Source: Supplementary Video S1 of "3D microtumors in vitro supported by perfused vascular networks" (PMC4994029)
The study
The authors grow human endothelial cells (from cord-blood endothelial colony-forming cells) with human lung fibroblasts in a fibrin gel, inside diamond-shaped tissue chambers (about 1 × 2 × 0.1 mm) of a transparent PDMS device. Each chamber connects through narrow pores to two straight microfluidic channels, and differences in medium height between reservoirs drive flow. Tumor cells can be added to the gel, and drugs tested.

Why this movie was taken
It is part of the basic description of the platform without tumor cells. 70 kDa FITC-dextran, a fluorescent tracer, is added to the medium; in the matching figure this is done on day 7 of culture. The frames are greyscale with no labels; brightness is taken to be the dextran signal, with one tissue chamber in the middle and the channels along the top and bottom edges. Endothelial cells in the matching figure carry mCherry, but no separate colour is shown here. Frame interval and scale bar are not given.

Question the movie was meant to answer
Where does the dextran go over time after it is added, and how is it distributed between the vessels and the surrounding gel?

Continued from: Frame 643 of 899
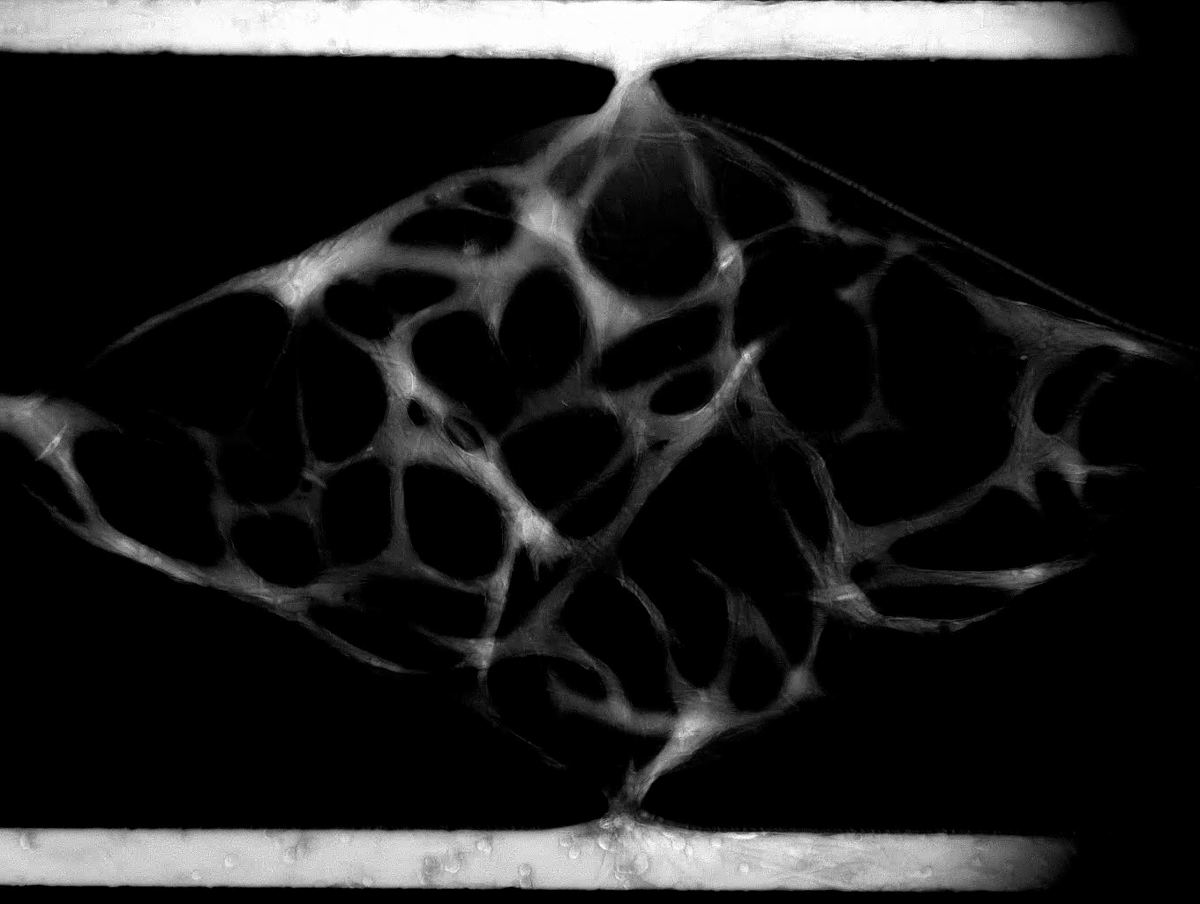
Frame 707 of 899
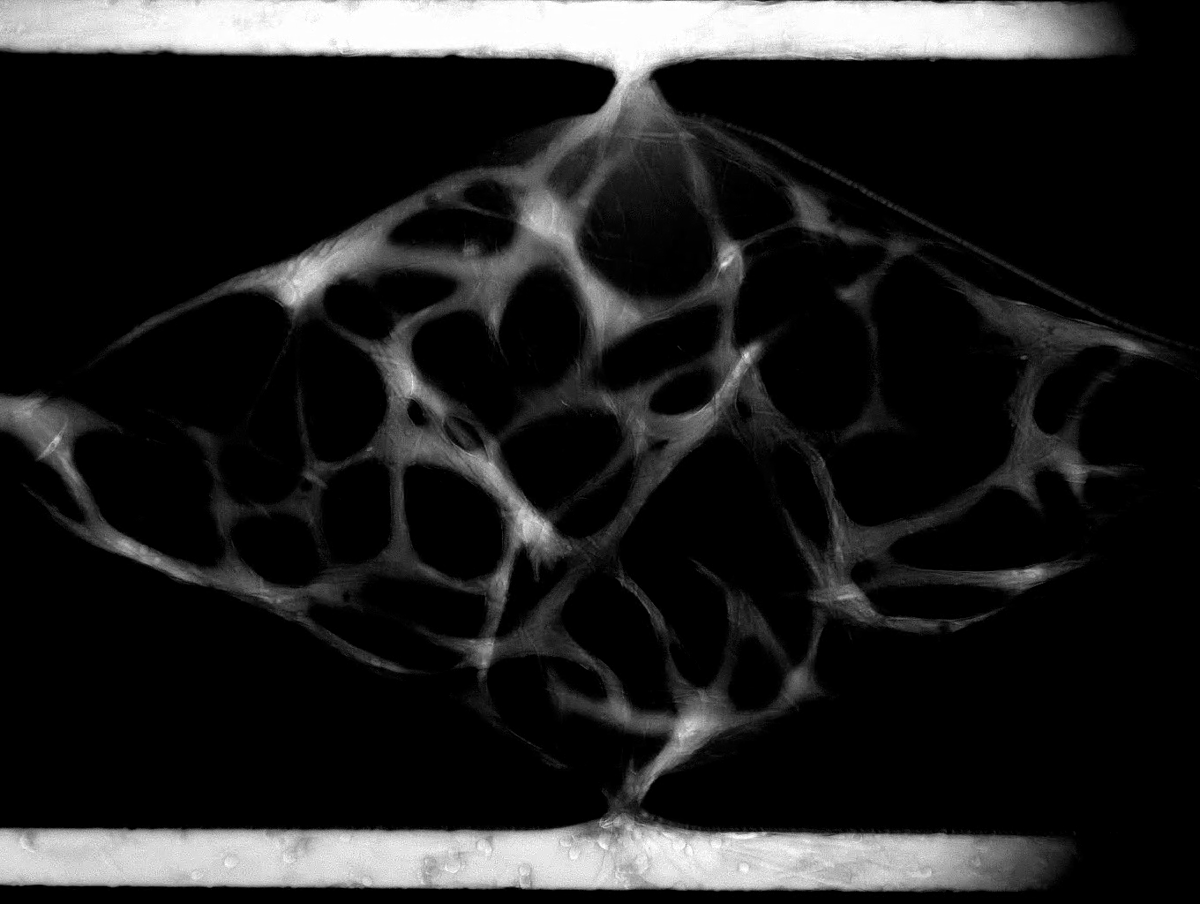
The bed stays close to steady perfusion, with dextran in the same connected lumens, no newly opened branch and no lasting change in vessel calibre. The plexus and remote branches end level or a few percent brighter, as expected when lumens are already loaded and inflow replaces labelled medium with more of the same. The outflow channel ends slightly brighter, so further collection there is now slow or hard to resolve near the top of the display range.

The haze below the upper pore still fades from the pore into the large loop, and it is advancing. Its middle part roughly doubles in signal, climbing steadily through the interval, while the device-wall line and bordering vessels rise only a few percent. Such a ratio is inflated close to the dark cutoff, but a steady climb under nearly constant brightness fits dextran creeping slowly into the gel near the pore. Most other gel islands keep dark, sharp borders beside equally long-filled vessels, so a local entry site remains likelier than general failure of endothelial junctions, with weak leakage still possible below the dark cutoff.

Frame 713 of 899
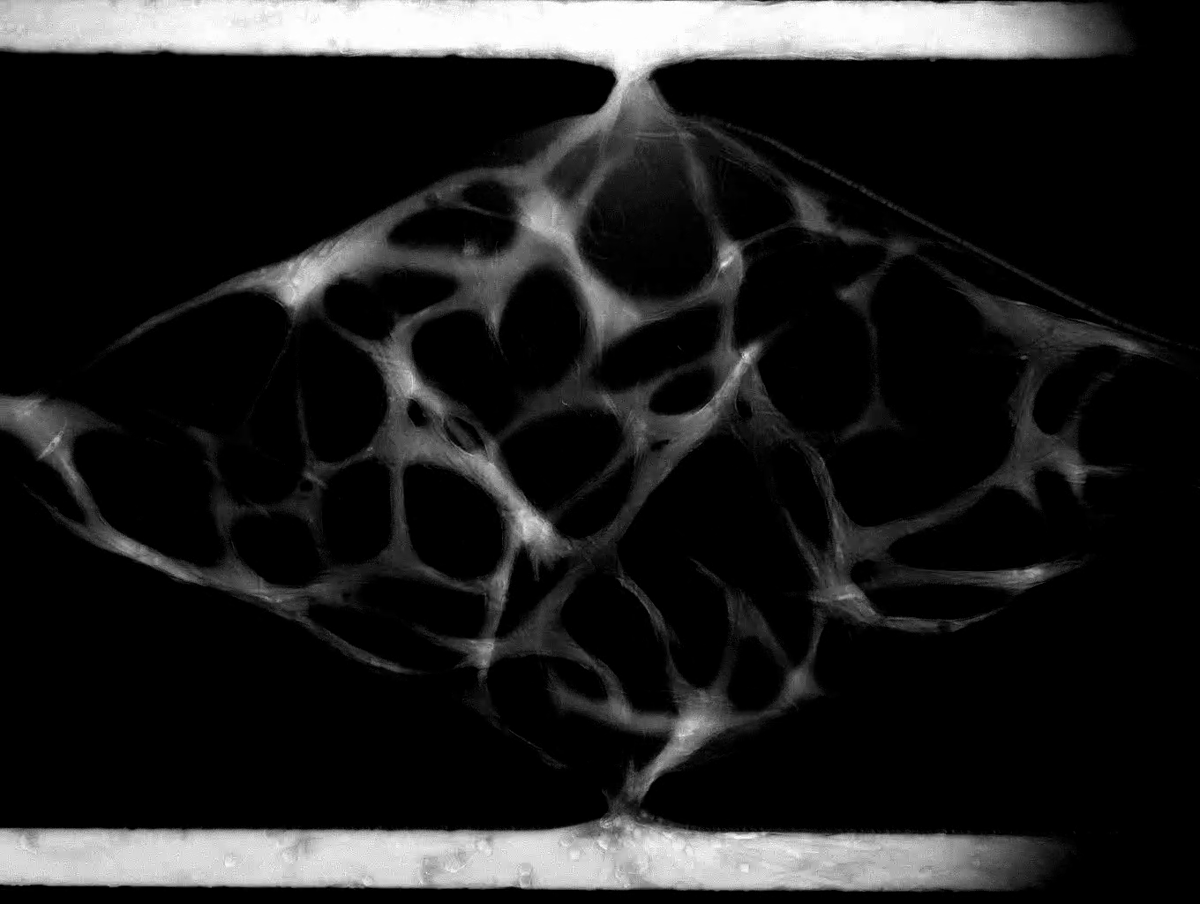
The perfused bed shows no lasting change: dextran stays in the same connected lumens, no branch opens and no vessel changes calibre. Both channels, the plexus and remote branches brighten together for a moment, then fall back and end level or slightly dimmer. Tracer carried by flow would reach the inlet, the bed and the outflow channel in sequence, so this is imaging flicker rather than a pulse of dextran or a change in perfusion.

The haze in the gel below the upper pore rises and falls with the vessels. A jump this brief shows how strongly flicker moves weak signal, so a single frame is a poor measure of the haze; the slow climb up to frame 707 lasted far longer and came while the vessels held nearly level, so it still reads as entry of dextran. At the brightest moment a few gel islands within the plexus look very slightly less black, then darken again, which fits weak signal near the dark cutoff and says nothing about new leakage. Their borders stay sharp, so the endothelium still shows no gross leak.

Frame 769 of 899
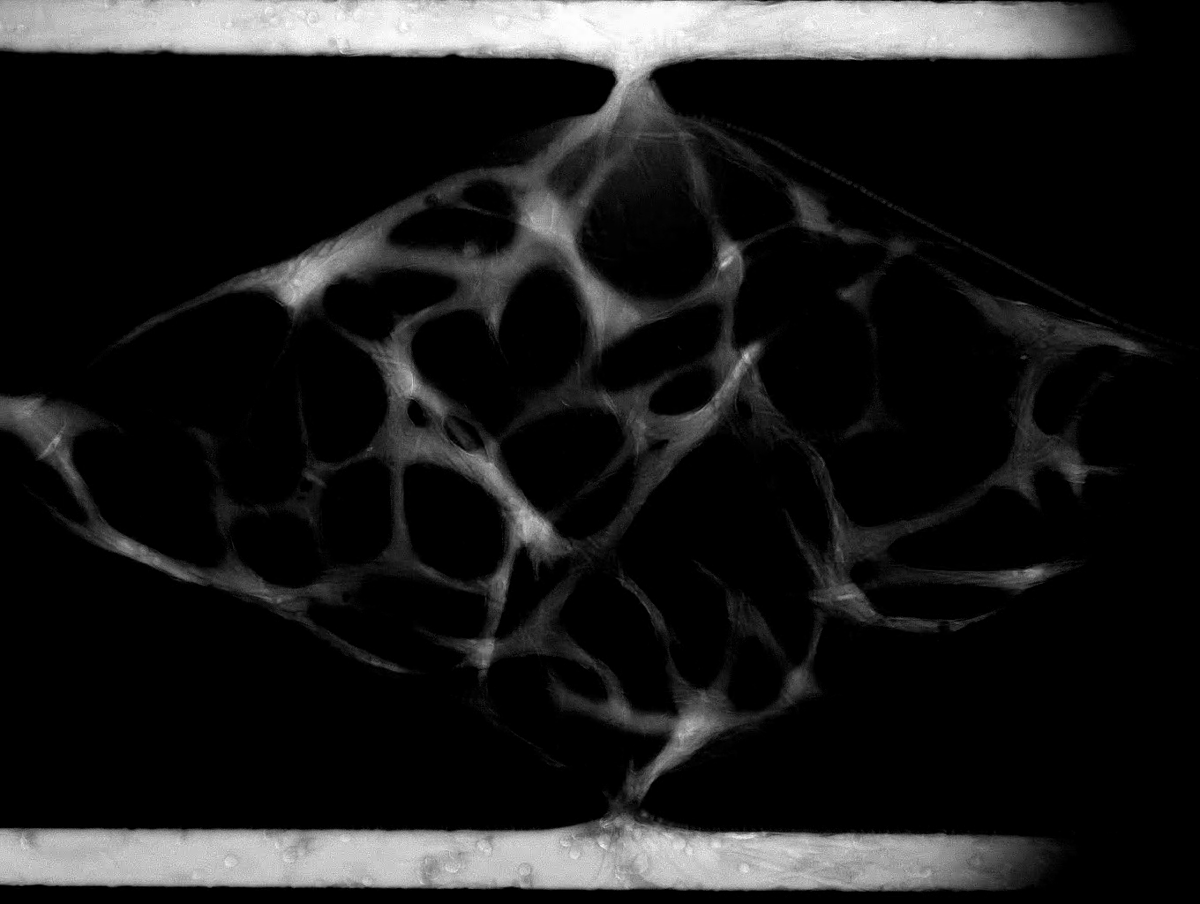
The bed remains in near-steady perfusion: dextran occupies the same connected lumens, no branch opens and no vessel changes calibre. Both channels, the plexus, remote branches and the device-wall line vary little for most of the interval, then dim together at its end. Clear medium washing in would dim the inlet before the distal branches, so lower illumination or gain is likelier than tracer loss, and the thinnest strands are probably slipping below the dark cutoff rather than emptying.

The dimming takes parts of the inlet channel below saturation, exposing texture and rounded bodies, possibly cells, like those in the outflow channel. The inlet is still somewhat brighter, but the two now look close, which supports strong tracer build-up downstream without giving a concentration ratio.

The haze below the upper pore weakens with the vessels and does not advance. Other gel islands stay dark with sharp borders, so gross endothelial leakage remains undetected, though this dimmer view is less sensitive to it.

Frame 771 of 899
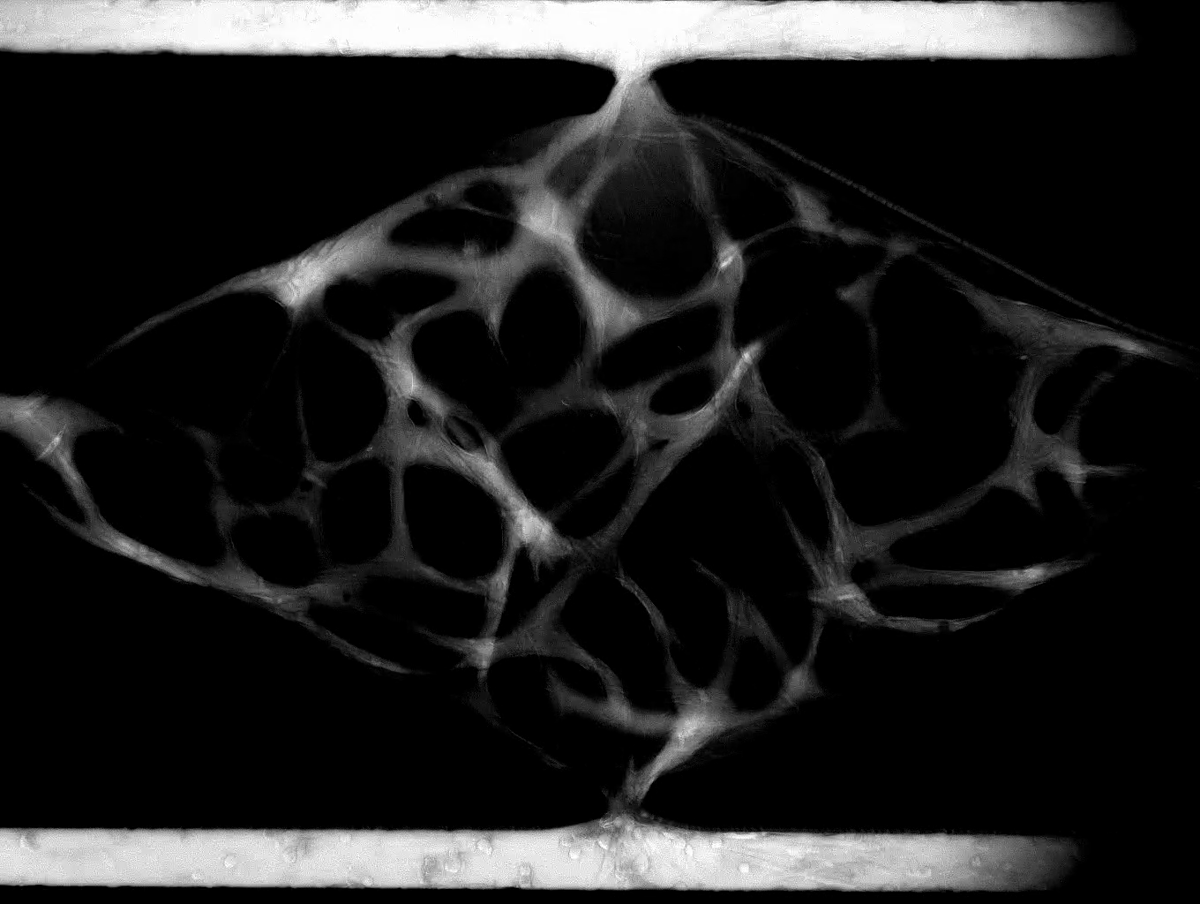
The perfused bed did not change over these two frames; the signal simply recovers from the dim moment at frame 769. Both channels, the plexus, remote branches and the non-perfused device-wall line brighten together, with no front of dextran moving from inlet to outlet. Refilling by flow would not be so simultaneous, so this supports reading that dimming as lower illumination or gain, not tracer loss.

The thinnest strands between the larger vessels reappear in place, and the tapering peripheral branches look slightly longer. They were therefore hidden below the dark cutoff, not emptied, and neither sprouting nor new filling is needed to explain the gain. Some apparent blind ends may likewise be vessels that continue too thin or too dim to see.

The haze in the gel below the upper pore brightens with the vessels and doesn't advance. Other gel islands stay dark and sharply bordered, so there is no new evidence of leakage across the endothelium.

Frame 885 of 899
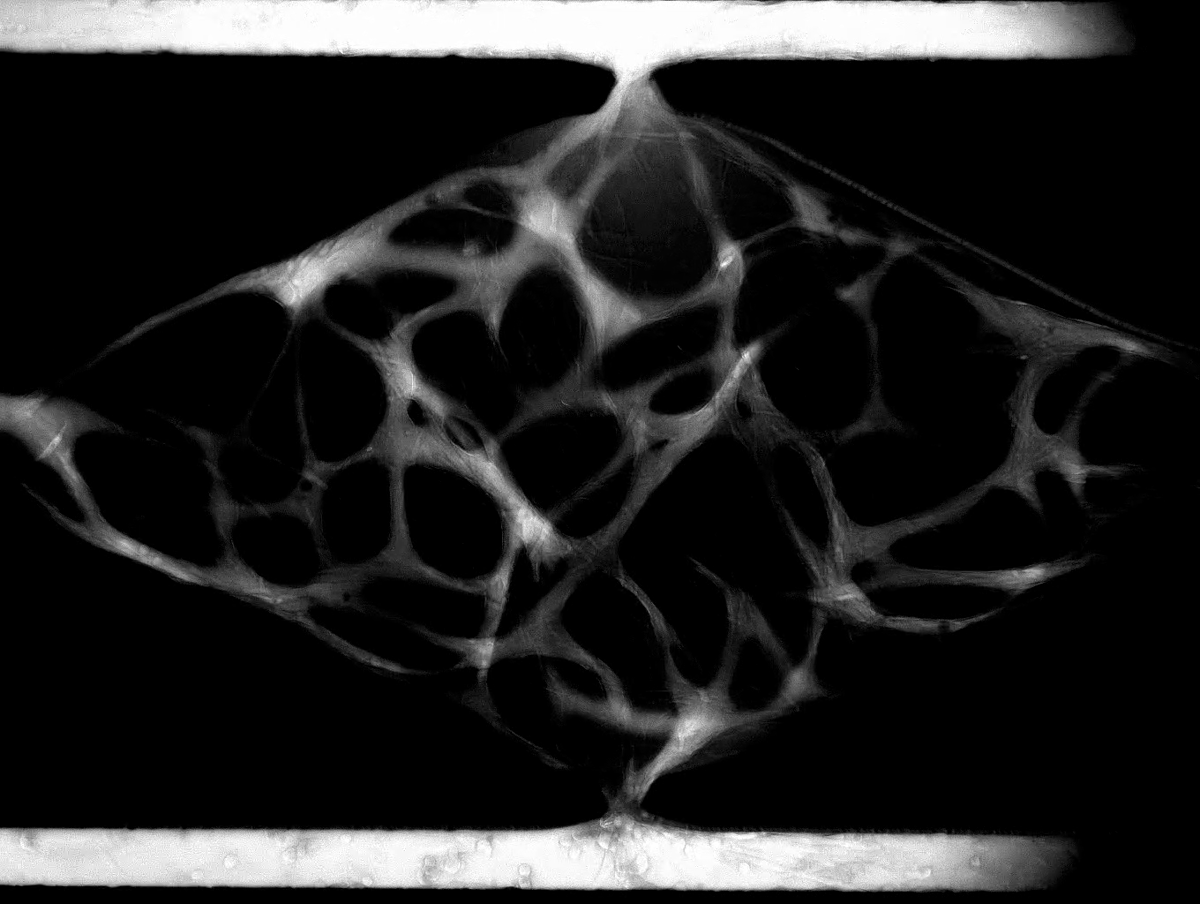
The bed stays close to steady perfusion, and the gel just below the upper pore goes on slowly taking up dextran, now with a clearer spread. The haze there grows gradually and ends fuller in the large loop, in the gel pocket beside it and in the strip between the feeder vessel and the chamber wall; it also begins to show in the next gel pocket, beyond the vessel on the loop's far side. The bordering vessels recover early from the dim view and then gain only a few percent, with the device-wall line nearly level, so shared flicker does not explain the gain. Spread on both sides of the feeder, still strongest at the pore and falling with distance from it, favours entry around an incompletely sealed pore, although leakage from the feeder itself could look similar.

A second, much weaker haze strengthens in the gel wedge between the vessel at the lower pore and the chamber wall. It may be dextran leaking from that vessel or entering at the lower pore, or out-of-focus light.

Farther from the pores, most gel islands stay dark beside equally long-filled lumens, so endothelial junctions show no network-wide failure, within the limit of the dark cutoff. No branch opens and vessel shapes hold. The outflow channel brightens a little more and nears saturation, consistent with continued tracer build-up downstream, but no longer a measure of this bed's drainage.

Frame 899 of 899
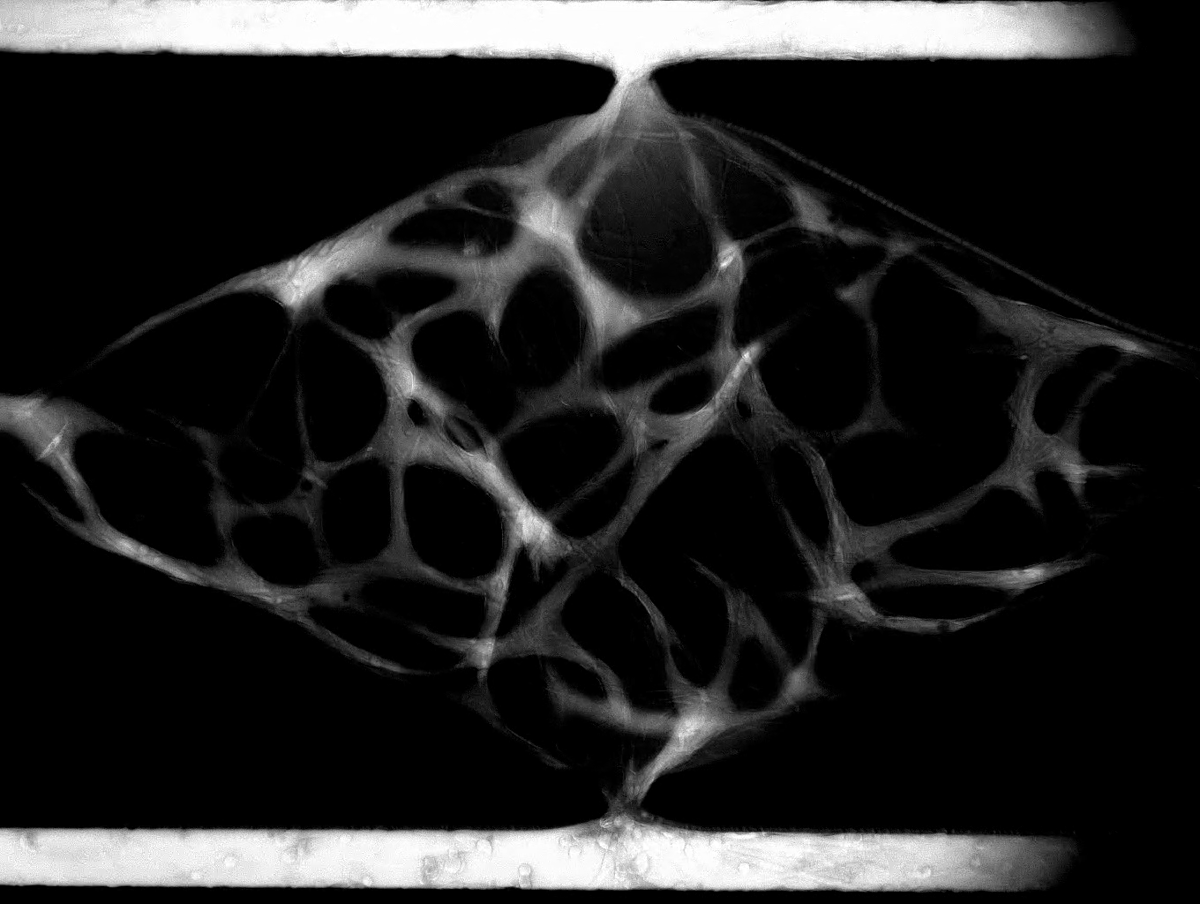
The bed ends the movie close to steady perfusion: dextran stays in the same connected lumens, no branch opens or changes calibre, and the slight wavering of the signal is within the usual flicker. The haze in the gel below the upper pore keeps its extent and its fade into the large loop. That shows the fuller haze at frame 885 was not a momentary peak, but the interval is too short to show further advance.

Over the whole movie, dextran enters from the upper channel, fills the best-connected vessels first and slower peripheral paths later, and very likely drains through the lower pore from before frame 167, although the lower channel also receives tracer from upstream soon after frame 200. The vessels never stop gaining altogether; the gain only becomes small from about frame 550. Most gel islands stay dark beside long-filled vessels, so the endothelium holds dextran well enough to prevent gross leakage. The main exception is the gel near the upper pore, where haze grows slowly over hundreds of frames, probably because of an incomplete seal there; a fainter haze beside the lower pore is less certain. Weak leakage elsewhere could still lie below the dark cutoff.

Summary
The chip holds a capillary bed built by endothelial cells with supporting fibroblasts. Lumens open to the channels at the pores, so a pressure difference can drive medium through the tissue. Times are frame numbers, because the interval is unknown.

At frame 1 neither channel nor vessels carry clear tracer. By frame 69 dextran has entered from the upper channel into the best-connected vessels. By frame 167 it has reached most of the network, and a tapering band growing along one side of the lower pore marks very likely outflow. Soon after frame 200 labelled medium also reaches the lower channel from upstream, spreading toward the pore; the channel then brightens until it is near saturation. The vessels keep gaining ever more slowly: from about frame 275 to the end the upper plexus brightens by roughly half and vessels near the lower pore about double or more, most of it before frame 550, with the bare device wall unchanged. The uneven order probably reflects different path resistances. Once filled, vessels show no clear calibre change. Abrupt shared brightness swings are imaging fluctuations. Haze in the gel below the upper pore is detectable by frame 275, distinct by frame 453 and still growing to frame 885.

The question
The movie answers this largely. The route is clear: dextran goes from the upper channel through connected vessels (frames 69–167) and very likely out at the lower pore (by frame 167). The lower channel also receives tracer from upstream (frame 241), so its brightness does not measure this bed's drainage.

Dextran is concentrated in lumens, and most gel islands stay dark to frame 899, which argues against gross endothelial leakage. The main exception is gel beside the upper pore (frames 453, 707, 899). Permeability cannot be measured: a dark cutoff may hide weak leakage, channels saturate, brightness fluctuates, and there is no time or length scale.

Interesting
First, dextran appears to enter gel around the upper pore, on both sides of the feeder vessel and fading with distance. It grows while nearby vessels barely change, so entry is likely, though its route is uncertain: the endothelium may seal the pore incompletely, or the feeder may leak. In a related chip, cells sealed the pores and no 70 kDa dextran was seen outside the vessels there (PMC7787972), so such entry is not inevitable. A fainter haze beside the vessel at the lower pore (frames 707–899) may be a second site or out-of-focus light. Confocal imaging of dextran with VE-cadherin and mCherry would help.

Second, a vessel along the lower chamber wall fills strongly toward its outer end at the chamber corner (by frame 167), before an obvious filled link to the plexus, and the vessel inside the opposite bare wall also brightens early at its outer corner. Vessels may join neighbouring chambers, giving further inlets. I am moderately unsure, since dim branches could feed them. A wider field, or tracer given to one chamber alone, would test this.

Third, some late-filling branches taper to apparent blind ends (frames 453–899). They may be sprouts with lumens, filled mainly by diffusion, or vessels continuing too thin to see. This is a guess. Bead tracking would test for flow, and imaging mCherry over days would show whether the tips grow, connect or regress.

